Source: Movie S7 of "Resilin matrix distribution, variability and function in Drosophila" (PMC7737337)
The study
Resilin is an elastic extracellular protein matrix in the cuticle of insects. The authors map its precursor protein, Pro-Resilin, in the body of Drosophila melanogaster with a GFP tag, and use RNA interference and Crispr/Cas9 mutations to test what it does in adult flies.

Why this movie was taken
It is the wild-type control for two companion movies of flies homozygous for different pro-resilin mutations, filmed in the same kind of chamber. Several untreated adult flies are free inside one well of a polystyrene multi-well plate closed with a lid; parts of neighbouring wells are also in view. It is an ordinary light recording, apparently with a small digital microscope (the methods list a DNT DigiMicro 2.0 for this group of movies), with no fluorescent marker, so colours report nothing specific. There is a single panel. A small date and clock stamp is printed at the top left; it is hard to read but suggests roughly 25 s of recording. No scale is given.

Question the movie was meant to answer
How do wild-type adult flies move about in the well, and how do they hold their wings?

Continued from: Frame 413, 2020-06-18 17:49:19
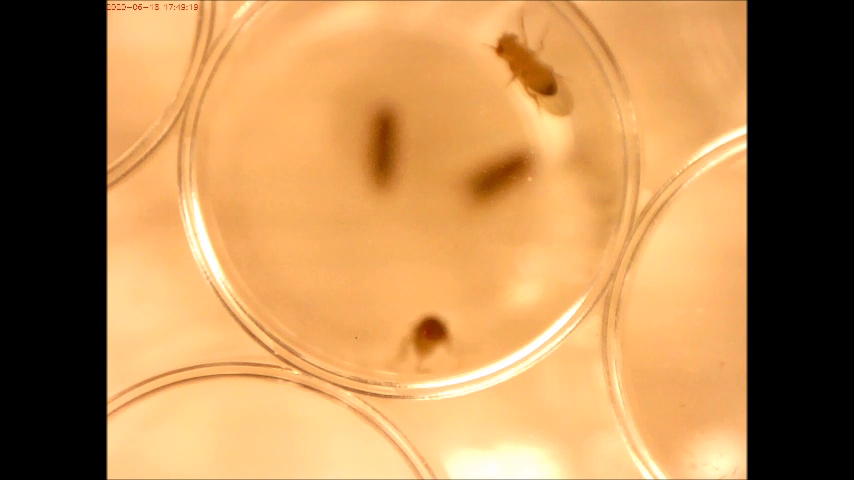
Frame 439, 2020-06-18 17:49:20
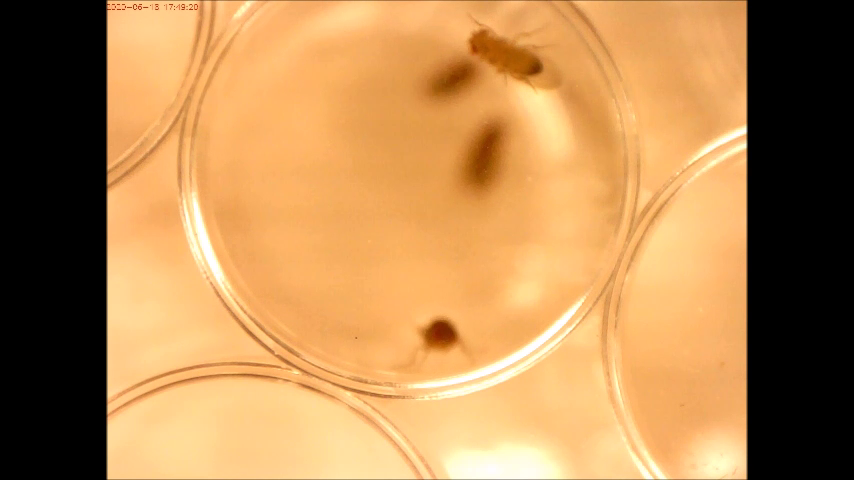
The two flies on the deeper surface start walking again after their pause, and the sharp fly follows. The fly farther from the rim pivots first, swings round by more than 45 degrees, then covers over a body length toward the sharp fly. Its deeper neighbour turns about 45 degrees in the opposite sense but advances only about a third of its length. Movement of one fly may have roused the others, although chance overlap of spontaneous bouts is possible.

The traveller's outline shortens as it nears the sharp fly's head. The sharp fly may partly hide it, or it may be tilting up the side wall; their different focus argues against contact.

The sharp fly stands almost still until the traveller approaches, then turns about 25 degrees and advances nearly half a body length, its rim-side legs outstretched. Its wings stay folded, so the hinge again holds its resting posture. The compact fly repositions its legs and shifts only slightly along the wall.

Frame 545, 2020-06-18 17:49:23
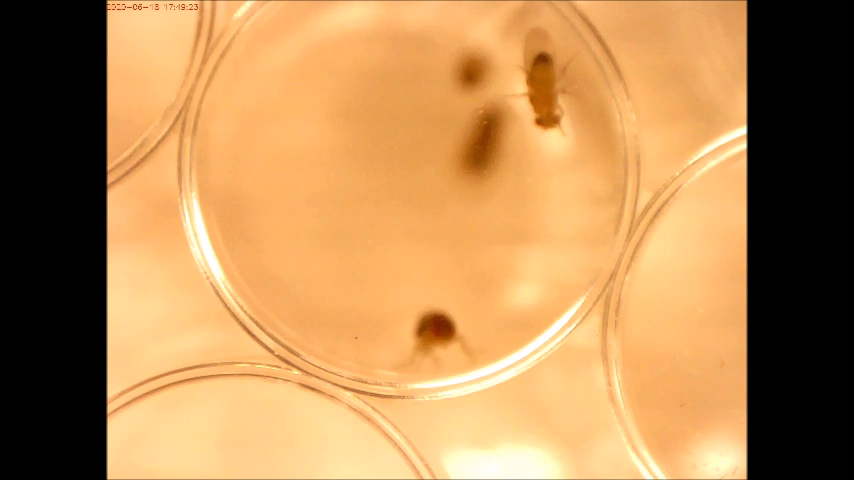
The deeper traveller is probably climbing or rearing against the side wall, because its body stays foreshortened to a compact spot even after the sharp fly uncovers it. This weakens the earlier alternative that the sharp fly merely hid part of its body. Its companion on the deeper surface stays essentially still.

The sharp fly pauses for more than a second with only small adjustments, then quickly swings roughly 90 degrees or more away from the rim and walks about a body length. A smaller correction in the same direction leaves it heading along the rim, before it slows. Sight of its deeper neighbours could have contributed, but their separation in depth and the long pause leave a spontaneous bout just as likely. Its wings remain folded into one blade through this large turn, and the dark abdominal tip again fits a male.

The compact fly shifts its legs and tilts its body slightly, perhaps bringing a pigmented eye into view, while still gripping the wall.

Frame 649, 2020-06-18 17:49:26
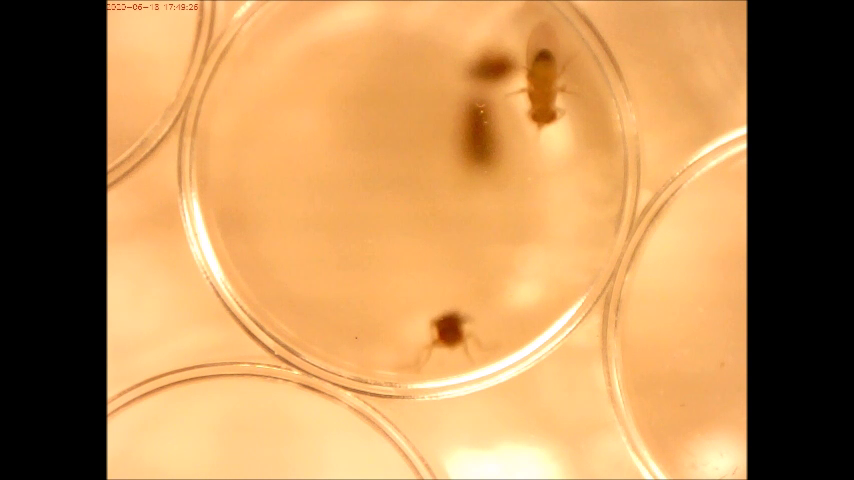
The flies spend most of these three seconds braced in place, changing posture rather than travelling. The foreshortened fly on the deeper side stays compact for more than a second and a half, then creeps about a quarter of a deep fly's length toward the rim, pivots and stretches into an outline lying across the gap toward the sharp fly's flank, which it holds. That outline is still only about half as long as its flat-lying companion, so it has probably tipped from a very steep stance to a less steep one, still raised or clinging to the lower wall. It sits well inside the visible rim, but flies at this depth look about a fifth smaller than at the lid, so the lower wall should also appear drawn inward. Its companion pivots roughly 25 degrees early, then stands still, so the two movements do not look coupled.

The sharp fly keeps its middle and hind legs planted and turns only slightly, while its forelegs shift and bend beside the head, fitting grooming or surface probing. Its wings stay folded.

The compact fly steps sideways by about half its body width and shows more legs around a narrower outline, so it has probably tilted to face the camera more directly while keeping its grip.

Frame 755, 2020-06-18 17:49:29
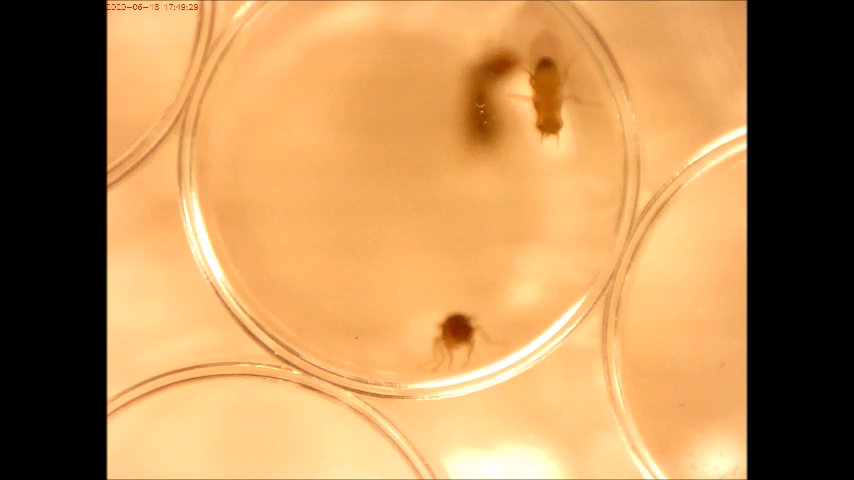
The two deeper flies come together while the sharp fly keeps grooming or probing, so this wild-type group shows local activity rather than sustained travel. The lower of the deep pair advances about a third of its length early on, shortly after its neighbour pivots slightly. Their outlines then stay merged for around two seconds. Similar blur suggests similar depth, so touch is possible but unresolved, and neither retreats as flies did in earlier encounters.

The compact fly rocks repeatedly where it clings. For a few tenths of a second at a time, a pale tapered part appears on its wall side, probably the abdomen seen past the head; at other moments, in two longer spells, a narrow darker projection swings out on the opposite side, away from the wall. The projection may be the tail end with folded wings tipping into view, or a wing being moved or groomed, so its wing posture cannot be judged. It finishes with several legs spread and a pigmented spot, probably an eye, facing the camera.

The sharp fly steps forward slightly with a brief turn of about 15 degrees, its forelegs bending beside the head and then reaching ahead while other legs brace it. Its wings remain folded.

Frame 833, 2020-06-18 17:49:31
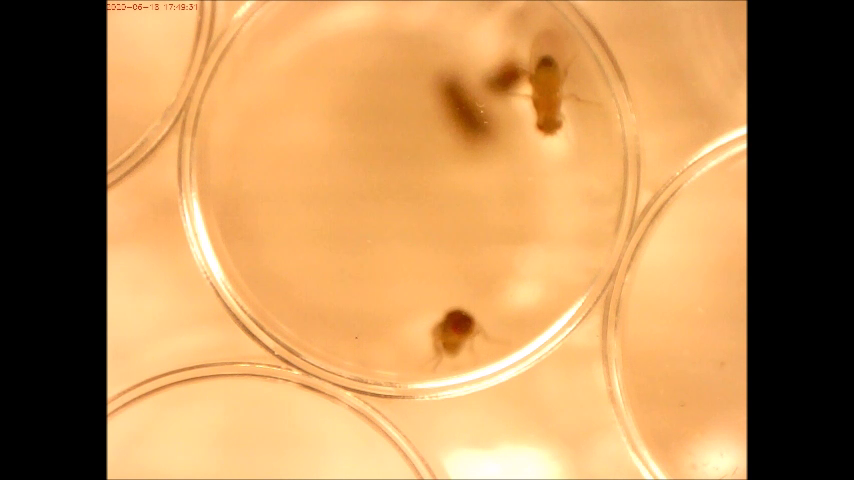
The two deeper flies end their close association: within about half a second the lower one pivots roughly 30 degrees and a clear gap opens, while its neighbour shifts only slightly. Both then stand nearly still, without chasing or fleeing. Touch may have prompted the turn, but contact was never resolved and a spontaneous adjustment fits equally well.

The sharp fly is now more probably grooming its head than probing the surface. Its forelegs, first stretched ahead, draw back beneath the head, which tilts briefly and exposes one eye more, while the other legs hold the body in place. In other Drosophila work, foreleg sweeps combined with head rotation clean the eyes and antennae, although individual strokes cannot be followed here. Its wings stay folded.

The compact fly tilts abruptly at the start and then holds the new stance. The pale taper on its wall side now stays in view below the dark, pigmented head end, which fits the abdomen seen past the head. The darker projection that swung out on its other side does not return, so whether that was a wing stays open.

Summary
Walking *Drosophila* coordinate six jointed legs through thoracic circuits, while wing-hinge muscles and compliant cuticle fold the wings at rest. Resilin probably contributes to that compliance but is not visible here. From 17:49:08 to about 17:49:13, two sharply focused flies, probably inverted under the lid, walked in bursts along the rim and made turns of up to about 170 degrees. They met twice: at 17:49:10 the larger fly turned away, and at 17:49:14 the smaller one backed up and left. Around 17:49:16 the larger fly dropped, jumped or flew briefly to a deeper level, probably the floor, and afterwards apparently walked normally. Pauses then lengthened. A compact fly sidled along what is probably the side wall (17:49:19), the deeper flies travelled in short bouts and came together (about 17:49:27), then separated (about 17:49:30), and the smaller fly probably groomed its head. No sustained flight was seen.

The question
The movie answers the question partly. Wild-type locomotion is clear: flies walk, turn sharply, follow the rim, pause and restart, and hold on to the chamber's upper surface (frames at 17:49:08, 17:49:10 and 17:49:14). Wing posture is clear for the two sharp flies: both fold their wings back over the abdomen, overlapping and extending past its tip. The smaller fly keeps this posture to 17:49:31; the larger can be judged only until it changes depth at about 17:49:16. Flies in the companion mutant movies instead hold their wings apart or down at the sides, the held-down posture also reported for *pro-resilin* mutants of *D. suzukii* [PMC9539844]; some of them also stand on the well wall. Wing posture of the blurred and end-on flies is unresolved here, and flight is not tested. How strong and consistent the effect is needs more animals.

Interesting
First, a fly turned or backed away at both close meetings, without pursuit. This could be touch- or vision-triggered avoidance; I am moderately confident of the avoidance, not of its cue. Compare meetings in light and darkness, and silence leg mechanosensory neurons.

Second, one deep fly stayed still whenever it was clearly in view during the first six seconds, yet emerged turned or displaced from three of the four passes of a fly above it (about 17:49:09, 17:49:11 and 17:49:14, but not 17:49:12). Movement, shadow or vibration may rouse neighbours; in other work, flies use the motion of others as a cue to resume moving after freezing [PMC7442810]. Confidence is low, because passes are few and the other deep fly also moved around those three times. Track many groups, compare start times with shuffled controls, and present shadows or vibrations separately.

Third, the larger fly left its surface abruptly at 17:49:16. The change of depth is fairly certain; whether it jumped, flew or lost its grip is not. High-speed side-view filming would show leg extension and wingbeats. Repeating it in *pro-resilin* mutants would test whether attachment or takeoff depends on resilin, which this movie cannot show.

